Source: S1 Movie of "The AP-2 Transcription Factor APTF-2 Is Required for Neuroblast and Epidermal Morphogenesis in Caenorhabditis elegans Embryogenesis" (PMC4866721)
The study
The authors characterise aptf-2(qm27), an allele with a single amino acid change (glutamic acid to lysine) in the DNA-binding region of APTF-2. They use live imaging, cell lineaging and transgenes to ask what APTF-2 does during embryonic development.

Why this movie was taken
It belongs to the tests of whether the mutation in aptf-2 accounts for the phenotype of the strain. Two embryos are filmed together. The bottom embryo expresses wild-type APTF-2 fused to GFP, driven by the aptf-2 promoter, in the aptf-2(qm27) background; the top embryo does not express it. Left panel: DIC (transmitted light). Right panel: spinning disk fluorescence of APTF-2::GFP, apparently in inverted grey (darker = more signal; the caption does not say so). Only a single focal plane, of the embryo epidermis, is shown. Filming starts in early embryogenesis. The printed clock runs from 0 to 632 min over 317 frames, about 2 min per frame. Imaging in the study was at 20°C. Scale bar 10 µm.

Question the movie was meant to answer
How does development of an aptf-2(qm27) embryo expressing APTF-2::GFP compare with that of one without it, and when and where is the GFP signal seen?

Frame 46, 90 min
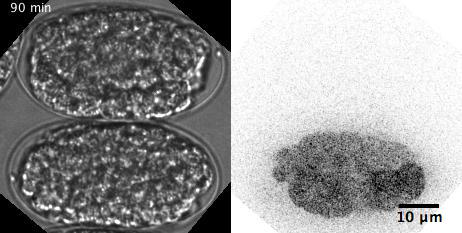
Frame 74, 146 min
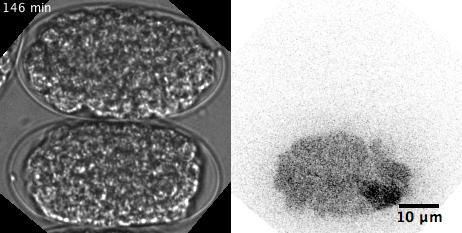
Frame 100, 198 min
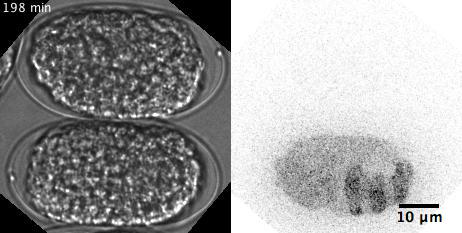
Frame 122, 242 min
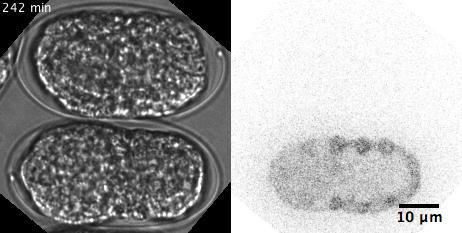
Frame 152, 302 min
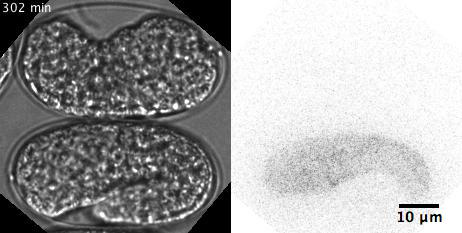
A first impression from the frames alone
Strong posterior cells lie on one side of the axis, then become labelled bands alternating with paler gaps. Frames: at 162 min the darkest mass sits on one side of the long axis, and the posterior cells on the other side are clearly weaker. By 180 min the same region holds about three dark transverse bands separated by paler strips, and the bands persist to 216 min. Established: left and right rows of dorsal epidermal cells interdigitate into a single row. Inference: a strongly labelled row interleaving with a weakly labelled row would give this alternation, so the reporter may be left-right unequal in sister lineages such as Caa and Cpa. Either APTF-2 level is asymmetric, or an extrachromosomal transgene was lost or silenced on one side. The second option would make rescue possible in a mosaic animal. Divisions, tilt and focus are alternatives.

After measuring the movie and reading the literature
One bright skin-cell row becomes alternating stripes
In this one worm embryo a bright patch of future skin cells lies on one side of the back and then turns into bright stripes separated by dimmer ones, which fits a brighter row of cells slotting between a dimmer row, although cell outlines were not imaged and the movie cannot say why the two sides differ.

What could not be tested comes first. This is one embryo in one plane, with no junction or nuclear marker beside the reporter, no lineage tracing and no verified handedness. So neither row is named left or right, and the cause is open.

In C. elegans the dorsal epidermis begins as two rows that slide between one another until each cell spans the back (established; Fig 2A). In the rescued embryo of S1 Movie, the strongest APTF-2::GFP lies on one side of the posterior back just before this. It is brighter than the other side in 8 of 8 sampled frames (66-82), by 1.51-1.86 in box means but nearer 1.5 against the weak plateau; anterior tissue differs by 1.06-1.14. The border is sharp in 5 of 8 frames and gradual in 3, so a local tilt is unlikely but not excluded. The patch appears to lead back to one rounded cell at frames 26-33, where it is only about 1.1 times anterior tissue, and the track is ambiguous at frames 34-46.

Three bright bands follow, in 11 of 11 frames (92-112) of the lower strip, but less consistently nearer the upper side. Their mean spacing is 5.6 µm (range 4.1-7.8), about two cells of the 2.7-3.3 µm measured during intercalation in one wild-type embryo. When the plane cuts deeper, the bands appear as dots on both rims, positively in register in 14 of 14 frames, mean 0.51, without a shuffled null. Against the reading, tip advance is not clean, and after frame 96 the bands are not continuous across the width in one plane. I keep the claim that a brighter row interleaves with a weaker one, at about 70%.

The paper reports enrichment in C-derived epidermis, and its tree marks Caa and Cpa on both sides, Caap less than Cpap. That disagrees with a strong constant difference, but the tree scores nuclear enrichment, not total protein. Simple array loss is weakened by the Methods, which name an integrated, fully viable strain, and by the weak cells still matching anterior tissue. Unequal dose or expression, and a true lineage difference, both remain; a chromatin study reports Caa and Cpa skin to be alike. The suggestion of rescue in a mosaic animal does not follow, because the weak row still carries the protein. The pattern is real in this embryo and unreported in what I read, but of modest interest until repeated.

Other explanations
(a) Local tilt, focus or display scaling: about 10%. For: one plane; the anterior control does not exclude a local posterior tilt; border gradual in 3 of 8 frames; pale area partly sub-epidermal. Against: anterior ratio 1.06-1.14, sharp border in 5 of 8 frames, dots in cross-section.
(b) All dorsal cells equally labelled, bands being thick or nucleus-bearing parts: about 10%. For: no junction marker; bands discontinuous in one plane at frames 96-114. Against: mean period about two cells, rims in register. Spacing cannot decide it before frame 92, because unintercalated cells can be about 5 µm wide.
(c) Weak cells belong to a different lineage, so no left-right comparison: about 15%. For: cells not lineaged. Against: established anatomy places C-derived cells in both posterior rows.
(d) Reproducible left-right difference in APTF-2 level between Caa and Cpa: about 20%. For: apparent origin in one early cell, integrated strain, Caap less red than Cpap in S15. Against: both sides enriched in that tree; n = 1 here; Cpa and Caa cannot be told apart in the movie.
(e) Loss of an extrachromosomal array in the weak row: about 8%, within the transgene group. For: 15.9% apparent loss at one division for one array. Against: Methods; weak cells still labelled.
(f) Division rounding: about 2%; bands persist through frames 92-112, about 40 min.

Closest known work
Nearest: PMC4866721 (source, opened). Same reporter and C-epidermis enrichment before intercalation; it scores nuclear enrichment, found on both sides, and does not mention unequal rows. What is left as new is only the unequal total signal between the two sides and the resulting stripes, in one embryo. PMC5127194 (passages): dorsal intercalation, cytoplasmic epidermal reporter, left/right pseudocolour; no reporter asymmetry in the passages read. PMC8073016 (passages): Caa and Cpa skin chromatin activity highly similar and symmetric lineages preset alike; low replicate correlation at some positions. PMC1539001 (passages): array loss gives clones, 15.9% apparent loss at one division; different tissue and reporter. PMC8814893 (search result only): MIG-10 in dorsal intercalation; no APTF-2.

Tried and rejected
Global tilt or shading: disfavoured by the anterior comparison; local posterior tilt not excluded. Nuclei of opposite rows as the dots: disfavoured by rim register. Otsu dark-area centroid before frame 86: uninformative, the threshold separated embryo from background. Pale upper area at frames 96-112 as the level of weak cells: rejected, partly interior. Naming the bright side left (Caa): not done, chirality unverified. Division rounds from the founder: not resolved. Adjacent-strip correlation using the y=200 strip: not relied on, it overlaps the scale bar. Literature searches found no report of one-sided APTF-2 signal; weak evidence, titles and abstracts only.

